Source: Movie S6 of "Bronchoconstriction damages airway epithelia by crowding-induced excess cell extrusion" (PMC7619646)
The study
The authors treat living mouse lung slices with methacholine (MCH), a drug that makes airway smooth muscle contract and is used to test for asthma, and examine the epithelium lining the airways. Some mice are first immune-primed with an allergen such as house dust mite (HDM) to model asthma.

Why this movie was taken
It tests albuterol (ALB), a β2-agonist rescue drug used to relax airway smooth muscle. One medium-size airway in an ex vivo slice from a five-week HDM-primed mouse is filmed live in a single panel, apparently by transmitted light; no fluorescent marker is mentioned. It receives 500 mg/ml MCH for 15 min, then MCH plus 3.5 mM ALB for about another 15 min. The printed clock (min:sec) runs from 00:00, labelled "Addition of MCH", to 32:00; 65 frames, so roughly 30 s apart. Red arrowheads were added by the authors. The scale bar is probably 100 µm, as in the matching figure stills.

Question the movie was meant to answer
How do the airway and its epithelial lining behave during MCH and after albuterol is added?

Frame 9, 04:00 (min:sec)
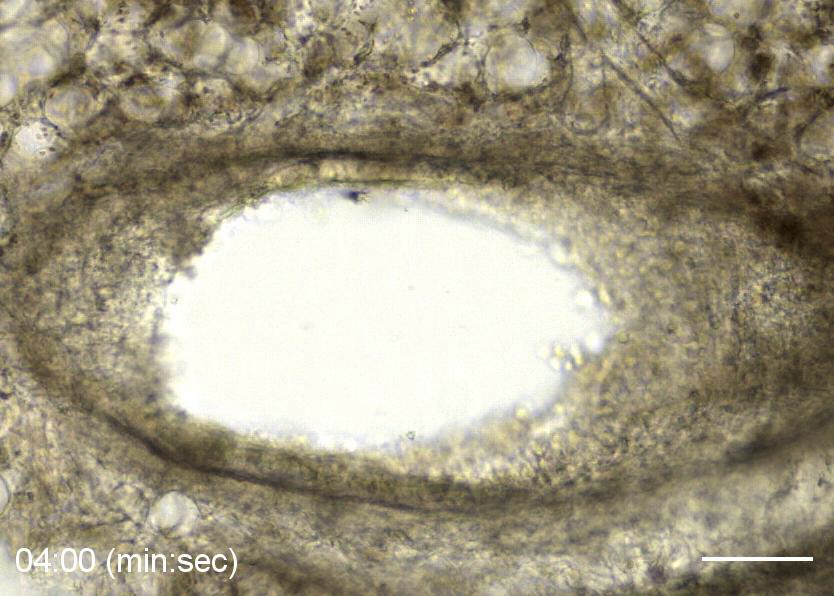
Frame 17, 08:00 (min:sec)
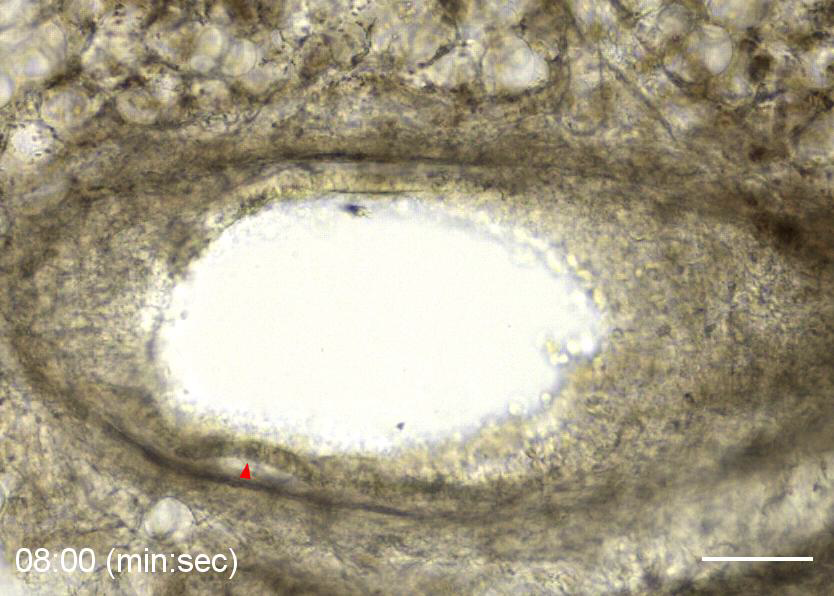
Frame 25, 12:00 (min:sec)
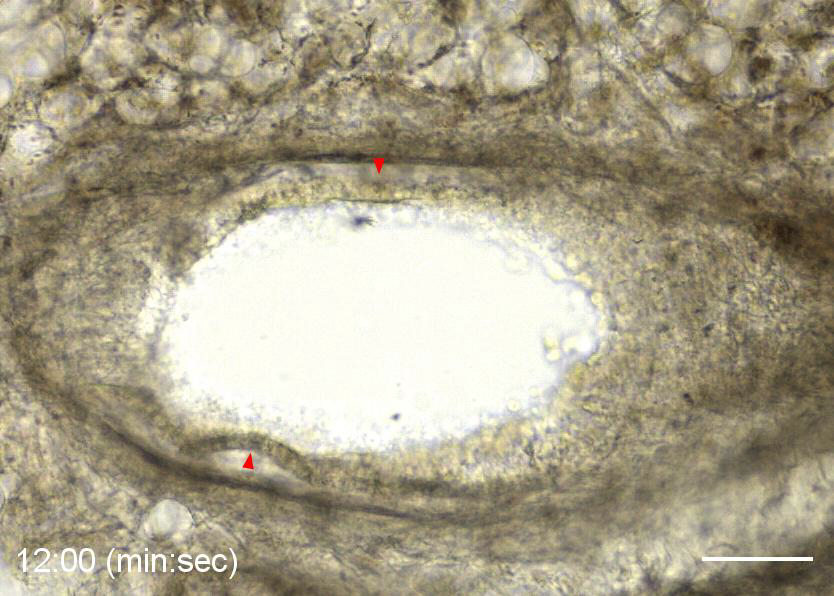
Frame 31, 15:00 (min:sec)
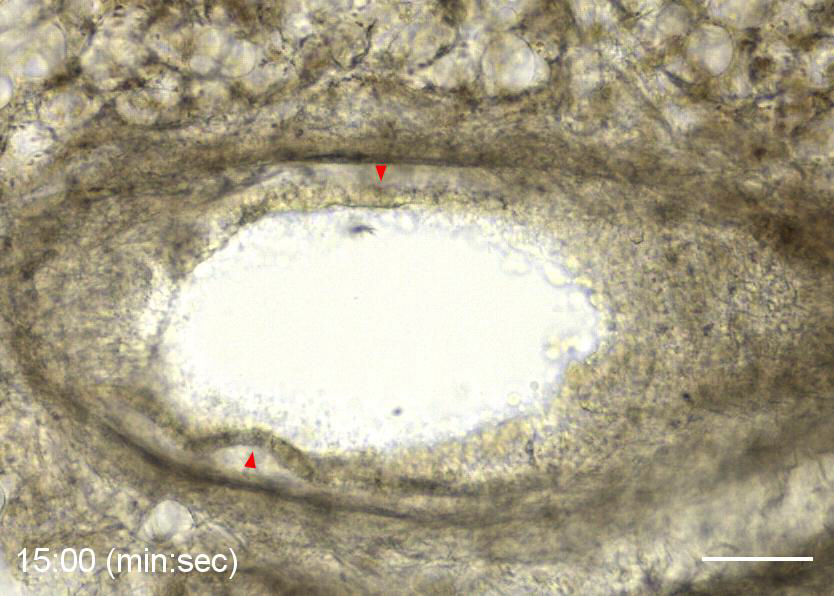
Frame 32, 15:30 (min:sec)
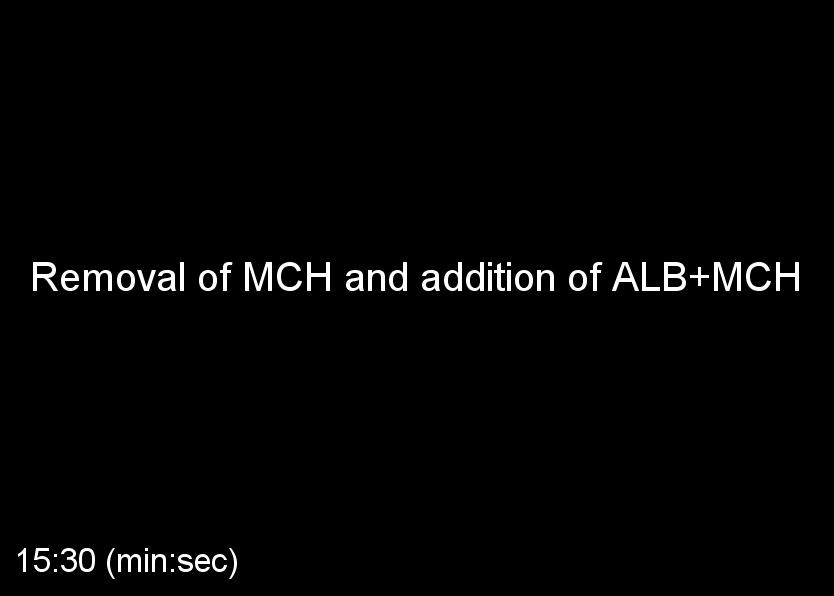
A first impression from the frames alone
Epithelium delaminates as a continuous sheet while the airway ring is not measurably narrowed. Seen: a gap faint at 05:00 opens under a columnar-looking strip, and a second long gap opens on the opposite wall. The outer walls stay almost still and the lumen stays larger than at the start. Established: methacholine should fold and crowd the lining by shortening the muscle ring. Inference: visible closure is not needed for separation in this plane. Near-isometric muscle tension, shortening along the airway or at another depth, osmotic stress from about 2.5 M drug, fluid entry beneath the lining, or allergen-weakened adhesion could each contribute. This is the clearest mismatch with the simple crowding model.

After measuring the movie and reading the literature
Airway lining peels off without visible airway narrowing
In one filmed mouse airway, the lining lifted off the muscle within minutes of methacholine and before albuterol, while the wall visible in that plane did not narrow; why it lifted is untested.

Two limits first. Only one plane was filmed, and no osmotic or muscle-blocking control exists among the movies, so the cause is untested. The main claim rests on one airway, on both its long walls.

In that airway the lining comes off as a sheet before albuterol is given. At 04:30-05:00 a thin bright band appears between the columnar strip and the lower muscle, and it brightens in each later sampled frame to 15:00. A longer gap opens along the upper wall by 07:00-10:00.

The wall does not do what simple crowding predicts. From 04:00 to 15:00, 40 of 40 landmarks outside the muscle were tracked. The walls kept their length to within 0.1% and moved about 2% apart. The lumen ended 7% above its start, although 6.4% below its peak. Earlier frames show more opening, but focus and tilt change there, so I do not use them. Outer tissue matches frame 11 at 0.92 or better while the gap grows, so refocusing does not explain the growth.

The strip itself moves. Points either side of the lower bump converge by 6-7%, so length in the buckle comes from the flanks. This suggests that grip was lost beyond the visible gap.

One of four other airways agrees in part: SMovies 7 and 8 show small gaps while landmarks spread. Three show no clear gap: S1 (unprimed), S2, which nearly closes, and S5, which barely narrows. So the effect is not general at this dose.

The authors mark these detachments and report denuding after methacholine, so the event is theirs. Their text places detachment as muscle sprang open with albuterol. Here it starts about ten minutes earlier, and wall separation afterwards changes by 1-2%. Lumen area, their constriction measure, falls by over a third under albuterol as lining lifts inward. I could not view Fig. 1F itself.

Why it lifts is open. The dose is about 2.5 M, over ten-thousand-fold above an ordinary slice study's maximum, so osmotic or fluid stress on weak adhesion is plausible. Against it, gadolinium and sphingosine kinase inhibitors reduce denuding in the same solution, and S1 and S5 lack clear gaps. Shortening out of plane is an equal rival.

Decisive tests: 3D stacks with an osmolarity-matched inert solute, and methacholine with a muscle blocker. The search for earlier reports covered open titles and abstracts only.

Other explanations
1. Muscle shortening at another depth or around the ring out of plane pushes the lining into view. For: 200-micron slice, oblique cut, one focal plane. Against: wall-to-wall distance rises 2% in frames 9-31. Not testable here. Likelihood 0.35.
2. Near-isometric muscle tension: shear without net shortening. For: MCH is a muscle agonist. Against: no wall rippling seen; tension alone does not give the lining excess length. 0.12.
3. Gaps already present, brought into view by focus drift or optical clearing. For: focus shifts and brightness rises in the first 4 min. Against: patches correlate at 0.92 or more in frames 11-31, and the strip converges 6-7%. 0.10 for first appearance, under 0.03 for growth.
4. Recoil of the ring under albuterol (the paper's wording). Cannot cause frames 10-31, which precede albuterol; afterwards the ring changes by about 1-2%. Under 0.05 for onset. Solution exchange may have enlarged the gaps.
5. Cutting, agarose or allergen priming weakening adhesion: possible cofactor, untested.

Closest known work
Nearest: PMC7619646 (opened, source). Same movie; reports sheet detachment and denuding after MCH and MCH+ALB. What is left as new is only the measured lack of narrowing in this plane, the sliding of the strip, and the timing before albuterol.
PMC4989902 (opened; only one abstract passage returned): tracks strain in mouse slices at 10^-4 M MCH, with compressive strain near the lumen as it narrows. Same kind of measurement; nothing on detachment in that passage.
PMC12400833 (opened, passages): HDM slices at 10^-7 to 10^-4 M MCH; maximal constriction unchanged by HDM; detachment not addressed in the passages.
PMC3795350 (opened, passages): epithelial cell shrinkage with osmolarity; no detachment in the passages.
PMC12571905 (abstract only): crowded single-cell extrusion. PMC1261536 (abstract only): altered laminins proposed for shedding in asthma.
Searches in checks showed no report of sheet detachment over a static wall.

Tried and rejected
Lumen area alone as constriction measure: wall position and lift-off both change it. Strain from frames 2-9: focus/tilt and a jump intervene. Early template tracks on the upper muscle edge mixed wall with lining (+10 to +20 px); replaced by points outside the muscle. Threshold areas in S1, S2 and S8 depend on brightness and cutoff (S1 rises at cutoff 130 and falls at 220), so S2 closure is judged by eye. In frames 35-65 tracks on the steep bump had correlations down to 0.41 and were not used. Dark lines at x=450 jump between wall lines and were not used. Arc/chord is hand traced.

